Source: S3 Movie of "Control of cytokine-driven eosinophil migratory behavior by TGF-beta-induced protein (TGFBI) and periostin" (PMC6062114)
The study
The authors purify eosinophils from the blood of donors with allergy, with or without mild asthma, stimulate them with IL-5 family cytokines, and compare how they behave on surfaces coated with TGFBI or with periostin, a related protein.

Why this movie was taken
It is one of four movies comparing the two proteins at two coating concentrations (5 and 10 µg/ml). Here the glass was coated with recombinant human TGFBI at 5 µg/ml and then blocked with fetal bovine serum; IL-5 was added at 50 ng/ml. Single panel, differential interference contrast with a 63x oil objective, no fluorescent marker; grey relief shows cell outline and internal texture. Videos were taken at 1 frame per second for 5 min, in the period 20–35 min after IL-5; the exact start is not given and no clock is printed. Scale bar 25 µm.

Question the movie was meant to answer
What shapes do IL-5-treated eosinophils have on this coating, and how, if at all, do shape and position change over time?

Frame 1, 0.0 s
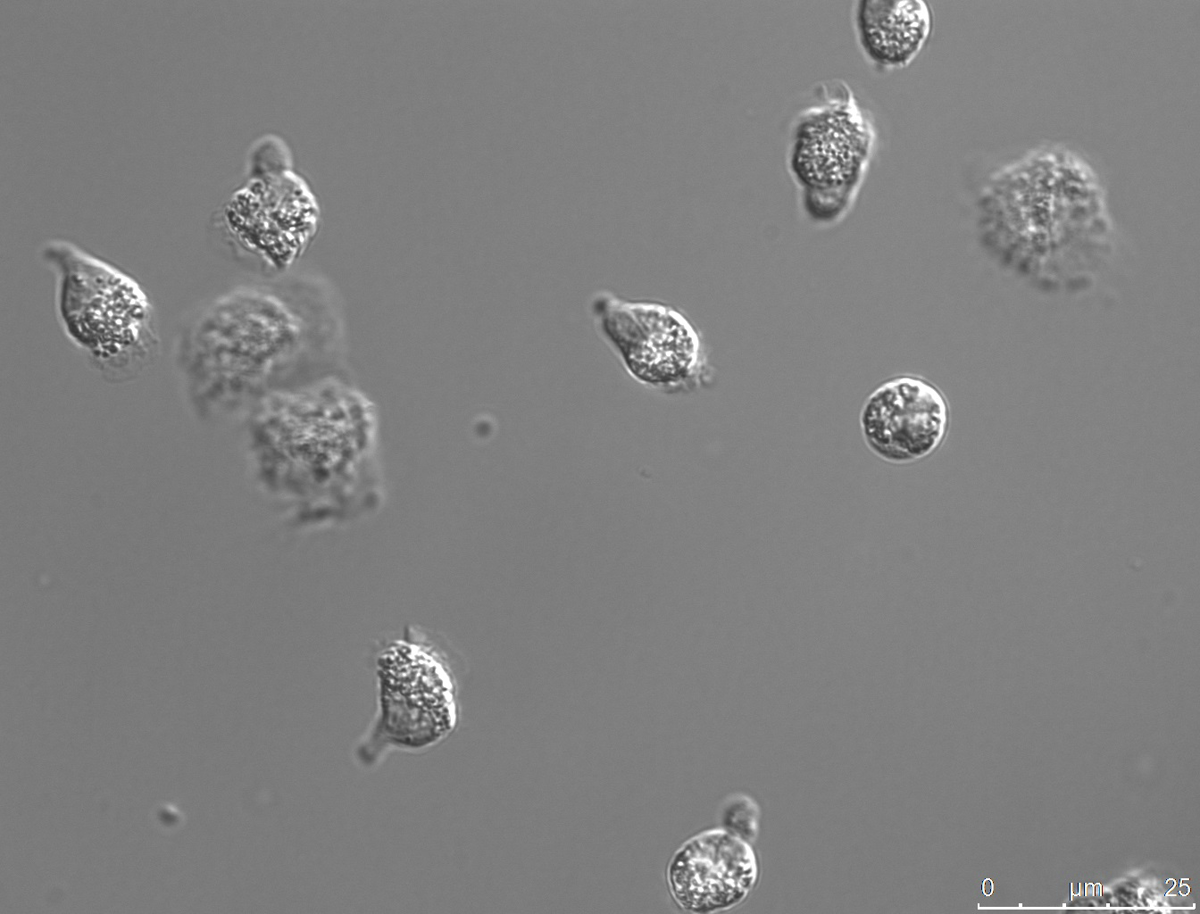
These are human blood eosinophils, granulocytes packed with secretory granules, settling on glass coated with TGFBI, a matrix protein related to periostin. In earlier work, IL-5 activates integrins, notably αMβ2, through which eosinophils adhere to and migrate on periostin (PMC3612688). The movie asks whether TGFBI also supports adhesion, and whether attached cells hold their shape, remodel or crawl. The serum block could add ligands of its own.

Most cells are already polarized, as expected 20 min or more after IL-5. Several have packed their granules into the main body and put out a smooth, granule-poor knob at one end. This resembles the nucleopod described in IL-5-treated eosinophils, a specialised uropod beside the nucleus (PMC5466952), though without a nuclear stain that is a guess. Some of these cells carry a thin, ruffled fringe roughly opposite the knob, probably an actin-rich leading edge with the knob as the rear. The knobs point different ways, as expected if IL-5 is uniform and each cell picks its own axis.

The response is uneven: one cell is still round, about 10 µm across, and three broader cells with dispersed granules and faint veils are probably flattened on the coating below focus, since blur also enlarges them. One frame cannot show whether any cell is moving.

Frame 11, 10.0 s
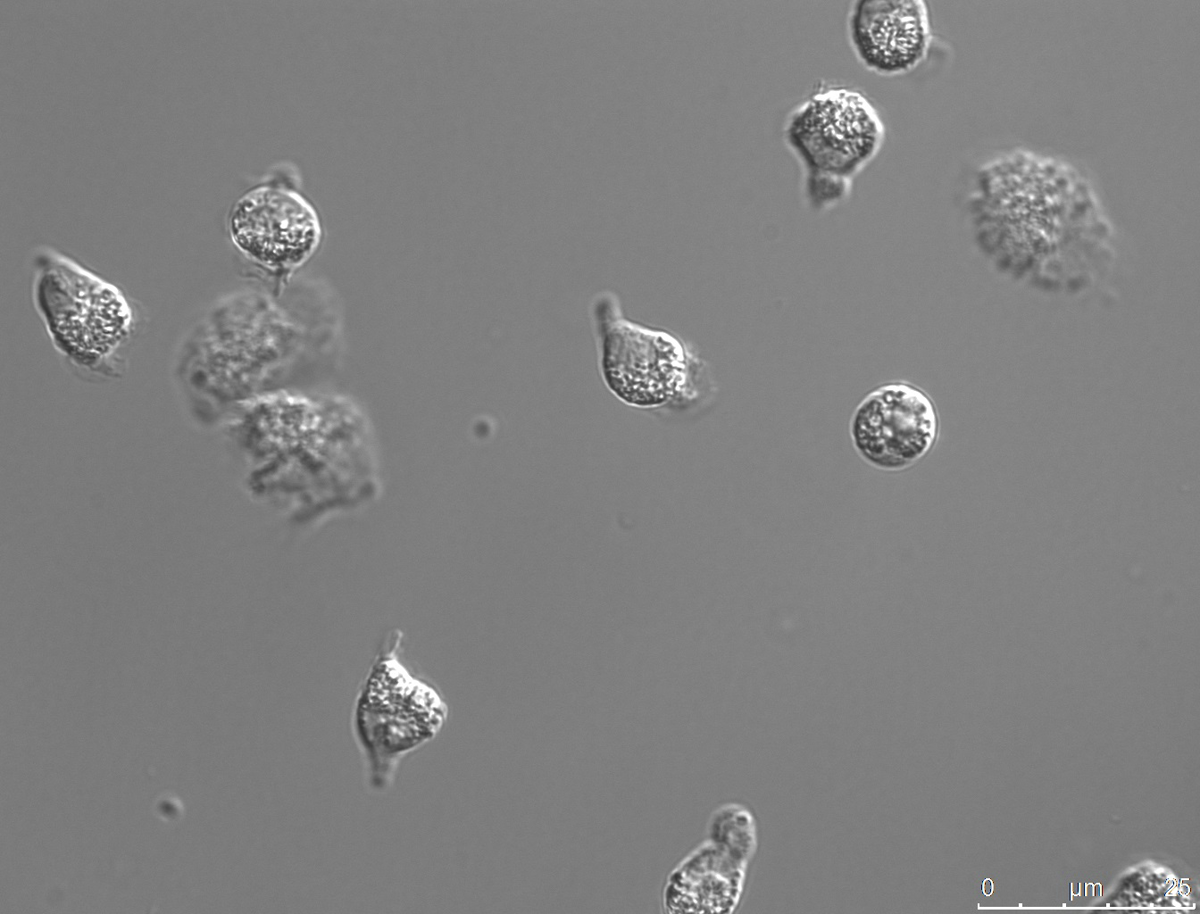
The eosinophils split into two behaviours. The three broad, granule-dispersed cells hold their positions. The lower cell of the pair shifts its granules toward its neighbour while its far corner stays put, as expected if it is spread and anchored while its contents keep moving.

The in-focus cells remodel within seconds, probably through cortical actomyosin contraction and actin-driven protrusion. The half-moon cell rounds up by about 5–7 s as it extends a thin spike opposite its knob, then becomes angular. The central cell lengthens and swings its knob while its opposite fringe fans out. The knob of the cell near the upper edge becomes sharply necked, whereas another cell's knob shortens, though tilting could mimic some of this.

Most of these cells also shift 1–3 µm in roughly the same direction, including the round cell, which keeps its shape. That suggests drift of loosely held cells more than crawling, and weakens my earlier reading of fringe and knob as the front and rear of migrating cells.

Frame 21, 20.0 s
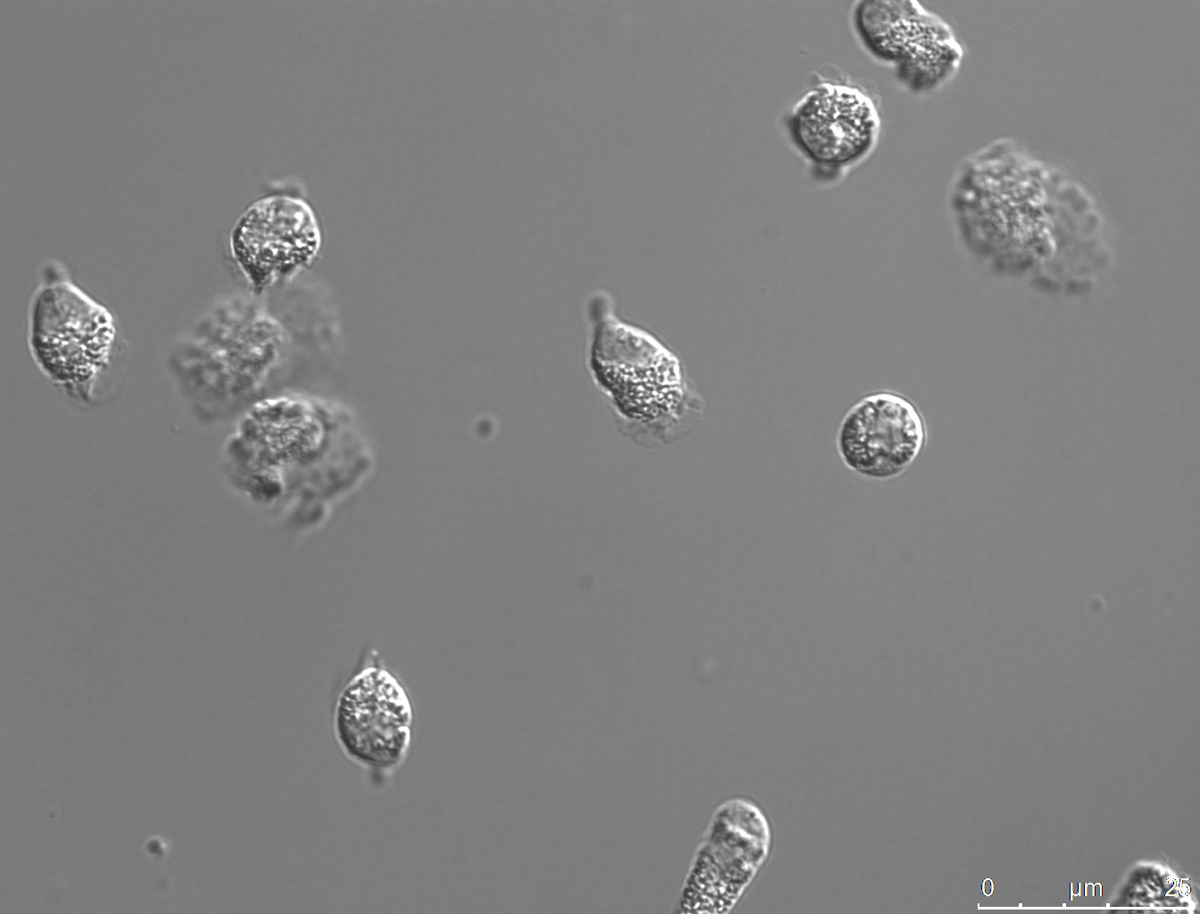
The spread eosinophils are now reorganizing while staying attached. The lower cell of the pair gathers its granules into a compact mass beside its neighbour, with a dense lump at its edge from about 13 s, leaving a granule-poor sheet whose far margin mostly holds, although one corner draws in by 2–3 µm. The lone broad cell also shifts its granules to one side. Actomyosin contraction probably pulls the cell body together while adhesions hold the sheet; partial retraction or rising toward focus would look similar.

Among the in-focus cells, polarity is labile. The spiky cell shortens both projections and becomes oval by about 17 s, the lowest cell loses its neck and becomes a smooth-capped cylinder, and the cell at the upper edge pushes out a granular lobe. The central cell keeps its axis, but its smooth zone now fills the body next to a slim knob, so its nucleus may lie there, beside the knob and not in it.

The round cell slides another 2 µm or so without changing outline, again suggesting weak adhesion and drift.

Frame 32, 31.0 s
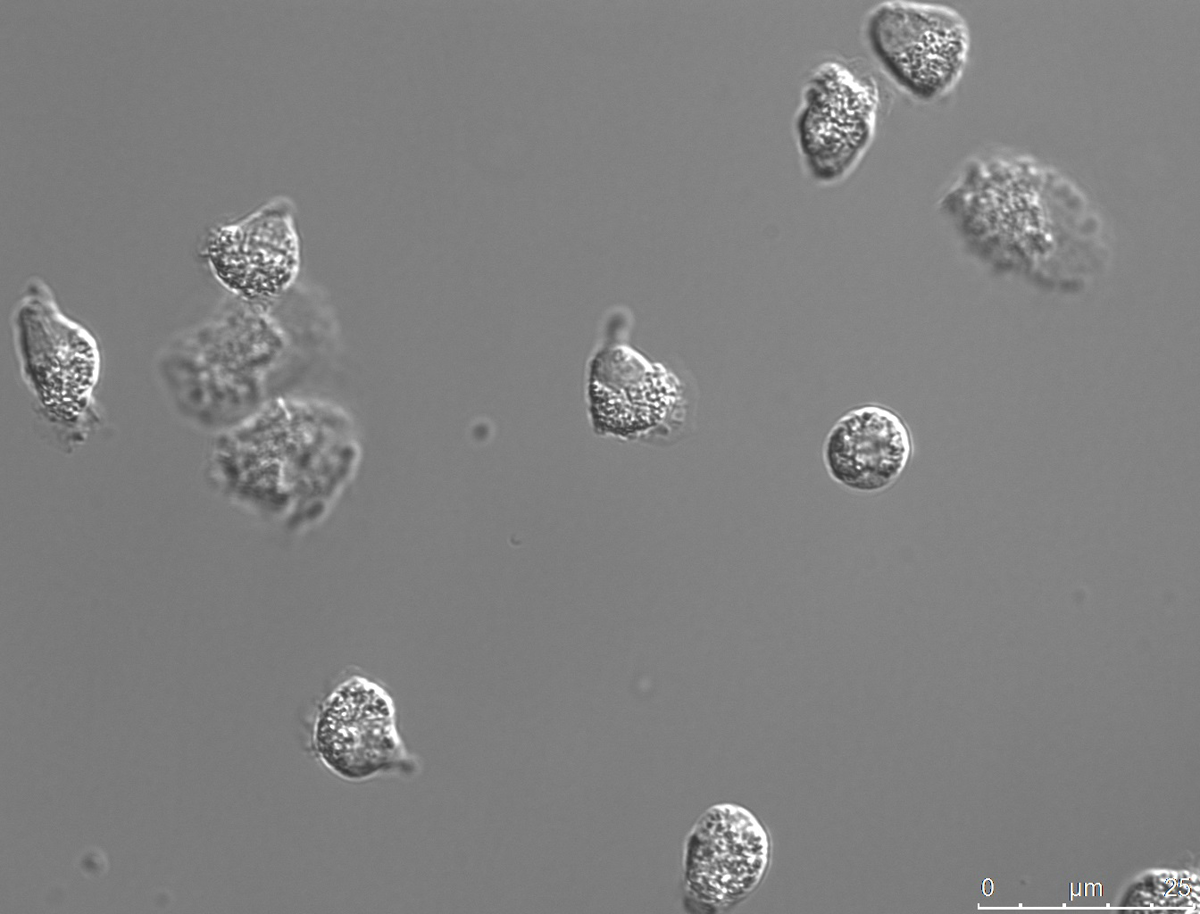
The spread eosinophil at the bottom of the pair reverses its gathering: its dense lump disperses by about 26 s and its granules fan back out, while the sheet's far margin barely moves. The granule mass also blurs again, so it had probably contracted and risen toward focus, then relaxed onto an anchored base. That argues against detachment.

The in-focus cells keep rebuilding their axes, probably as actomyosin contraction shifts around the cortex. The formerly spiky cell loses its spike by about 29 s, while its opposite knob slides round to one side and fine ruffles appear across from it. The lowest cell shortens into a granule-filled oval, and the two-lobed cell becomes a single wedge. The central cell shortens but keeps its knob; a rounded smooth zone beside it further suggests the nucleus lies in the body.

The round cell moves another 2 µm, and a free particle travels farther in roughly the same direction, supporting fluid drift. The two upper-edge cells do not follow, so attachment probably varies between cells.

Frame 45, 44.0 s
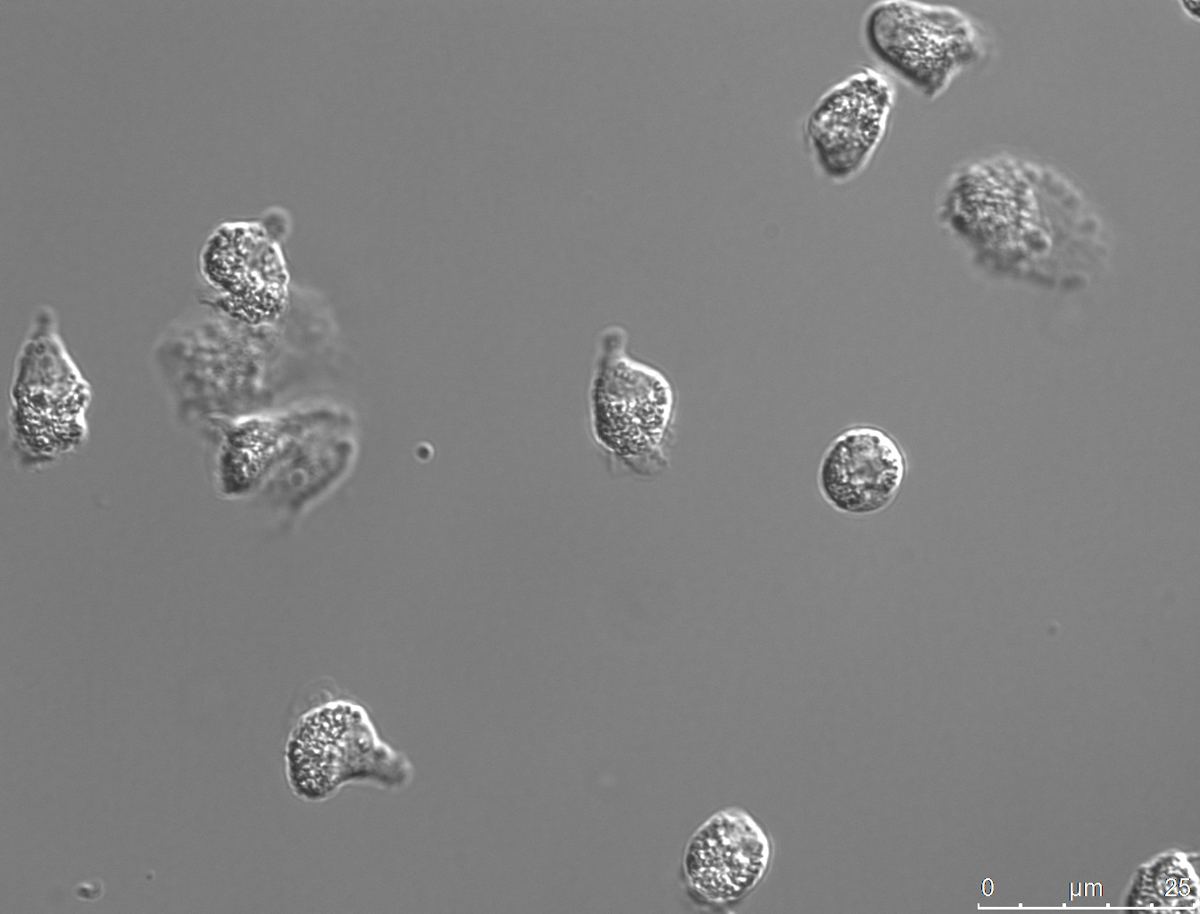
The spread eosinophil at the bottom of the pair contracts again: from about 35 s its granules pull to one side, and by 44 s they form a sharp, compact mass beside a granule-poor sheet whose far margin stays put. This repeats the gathering near 13–20 s after relaxation by 26 s, suggesting recurrent actomyosin contraction over a stable adhesive base. The lone broad cell also compacts its granules, with less change in outline.

The in-focus cells keep their knobs but reshape around them. The formerly spiky cell draws its knob into a thick, smooth tail; the tip barely moves while the body shifts about 3 µm away, so the tip may be tethered while the body drifts or crawls. The central cell refocuses its fringe opposite the knob, and granules encroach on its smooth zone, which shrinks but persists beside the knob. The cell above the pair pinches its knob into a bead only about 3 µm wide, perhaps a bleb.

The round cell slides another 2–3 µm, unchanged in shape, and a particle in suspension passes faster in nearly the same direction, again consistent with fluid drift.

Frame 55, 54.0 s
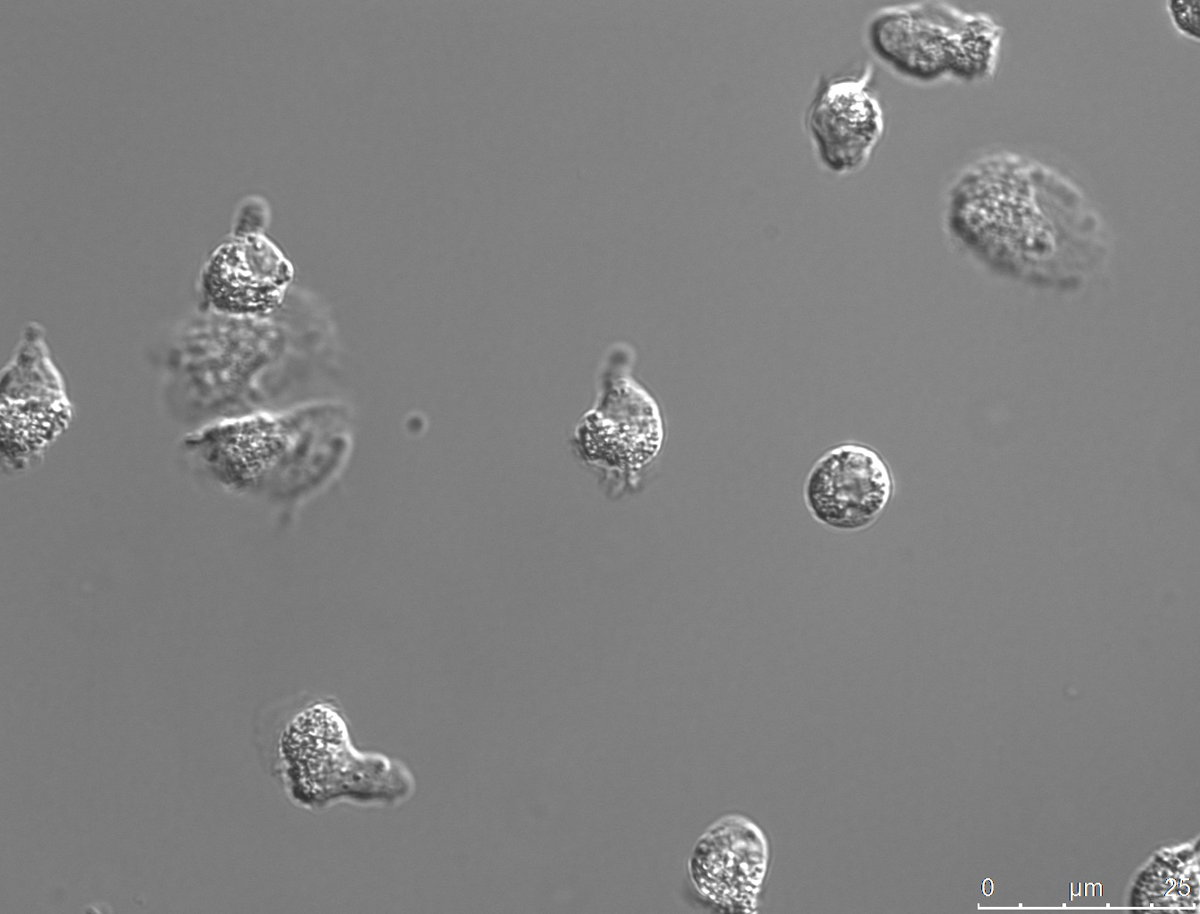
The spread eosinophil at the bottom of the pair relaxes again: its compact granule mass fans out along the border with its neighbour from about 47 s, while its far margin stays put. Two gather-and-release rounds in under a minute strengthen the case for recurrent contraction over an anchored base.

The in-focus cells keep reshaping. The central cell packs its granules toward its fringe, which breaks into finger-like protrusions, and the smooth zone beside the knob enlarges and becomes sharply bounded, perhaps the nucleus. The cell above the pair lengthens its bead into a necked knob, so it was probably not a transient bleb. One upper-edge cell pinches in a waist; its neighbour pulls back its tapered end, leaving a thin strand like a retraction fibre, which suggests local attachment. The formerly spiky cell bends into an L as its tail thickens around a nearly fixed tip.

The round cell slides another 2–3 µm and the central cell shifts similarly. A particle in suspension streams past at about 1.3 µm/s in the round cell's direction, which supports fluid flow as the cause of that shared shift.

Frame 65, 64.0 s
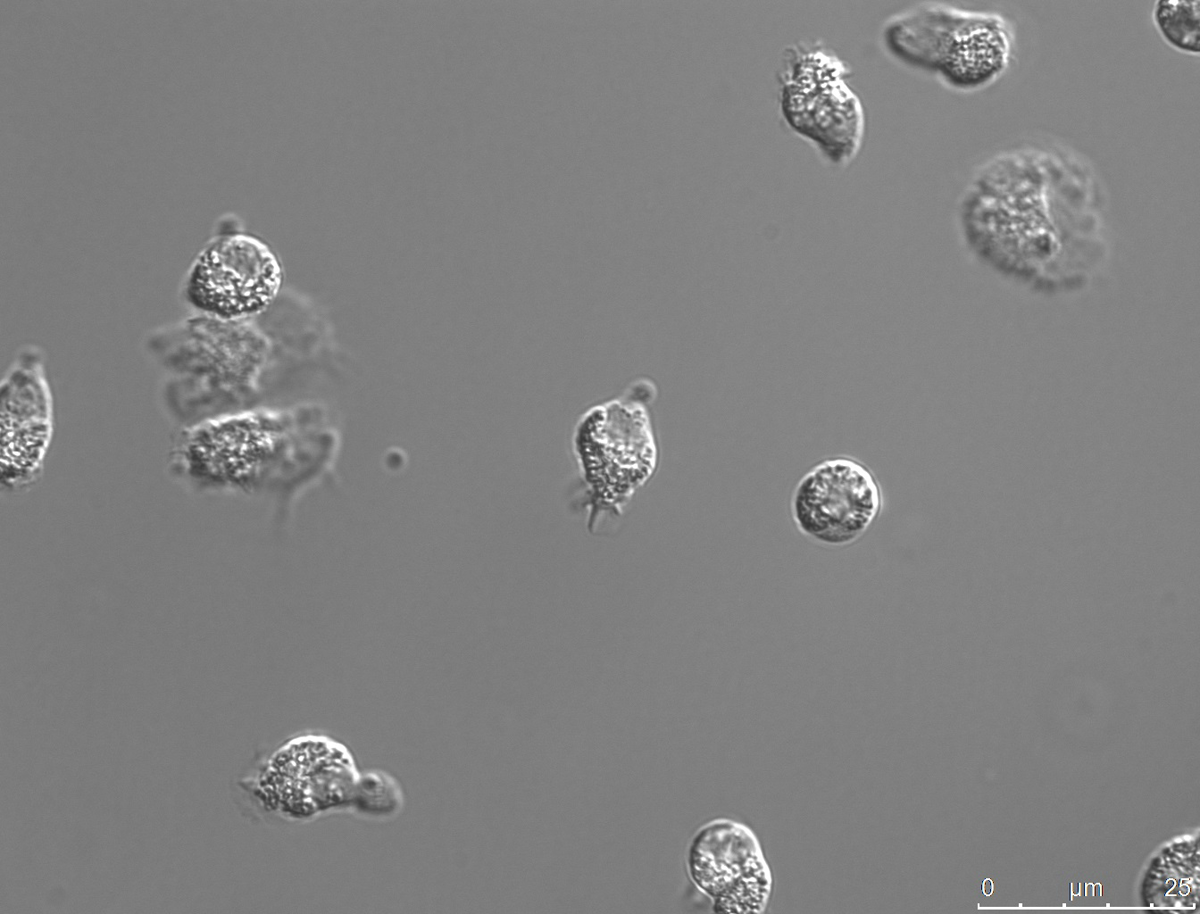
The in-focus eosinophils again sort granules away from part of the cell, but few axes last; the central cell is the exception, keeping its fringe and knob at opposite ends. The formerly spiky cell straightens from its L: by about 59 s its tail narrows into a neck with a round knob, and by 64 s its granular body tapers at the opposite, veiled end. One upper-edge cell gathers granules into one lobe, leaving the other smooth. The lowest cell pinches between a granule-poor and a granule-packed lobe. Cortical contraction at the necks probably drives this. Meanwhile, the cell above the pair draws its knob nearly flush, so knobs are reversible.

The other upper-edge cell turns its stranded end into a bristly, ruffled lobe by 59–64 s while its tapered end barely moves, so that strand may have been an early protrusion and not a retraction fibre. It extends against the shared drift, indicating active remodelling.

The pair's lower cell keeps its granules spread, but its far margin retreats 1–2 µm, so the anchoring is not absolute. The lone broad cell becomes rounder and ragged-edged. The round cell slides another 2 µm, unchanged in shape.

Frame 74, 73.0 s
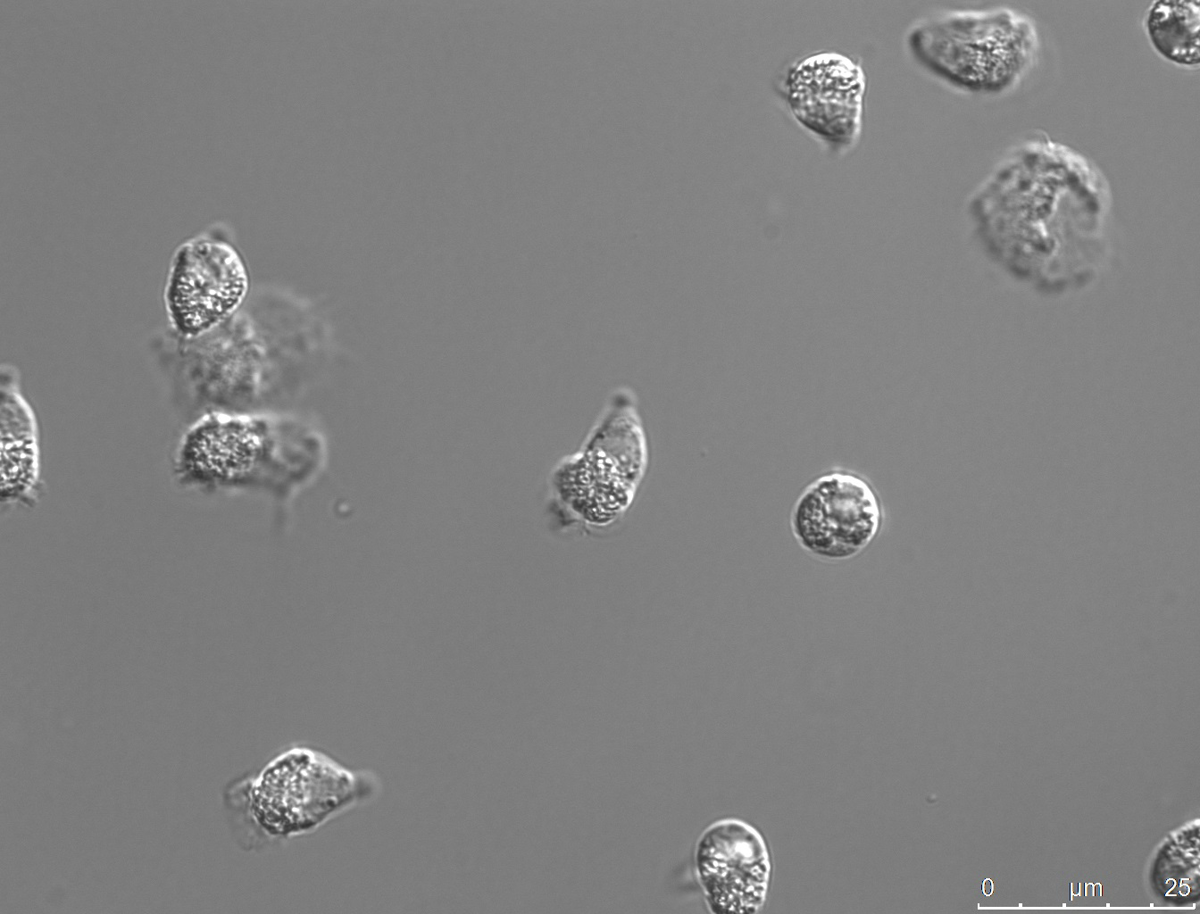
Several in-focus eosinophils now show a simpler front-rear arrangement. The formerly spiky cell draws its knob into a short taper from about 67 s while its opposite veil widens into a thin sheet. Its tail tip comes in about 3 µm and its front advances about 2 µm, the best sign of crawling so far; the tip I thought tethered has evidently let go. The central cell loses the neck below its knob, so its rear becomes a smooth cone that still ends in a small bead, and it crowds its granules into the other half, which bulges sideways by 72–73 s as its fingers shorten, probably through cortical contraction and new protrusion.

Polarity still resets elsewhere: the bristly lobe smooths over, and its two-lobed neighbour loses its waist and shifts about 3 µm away from the nearby bristly cell. The cell above the pair slides about 3 µm and becomes angular, nearly losing its knob.

The pair's lower cell gathers its granules again and its far margin retreats another 1–2 µm, but a thin strand beyond it stays fixed, probably a residual attachment. The round cell drifts about 2 µm, unchanged in shape.

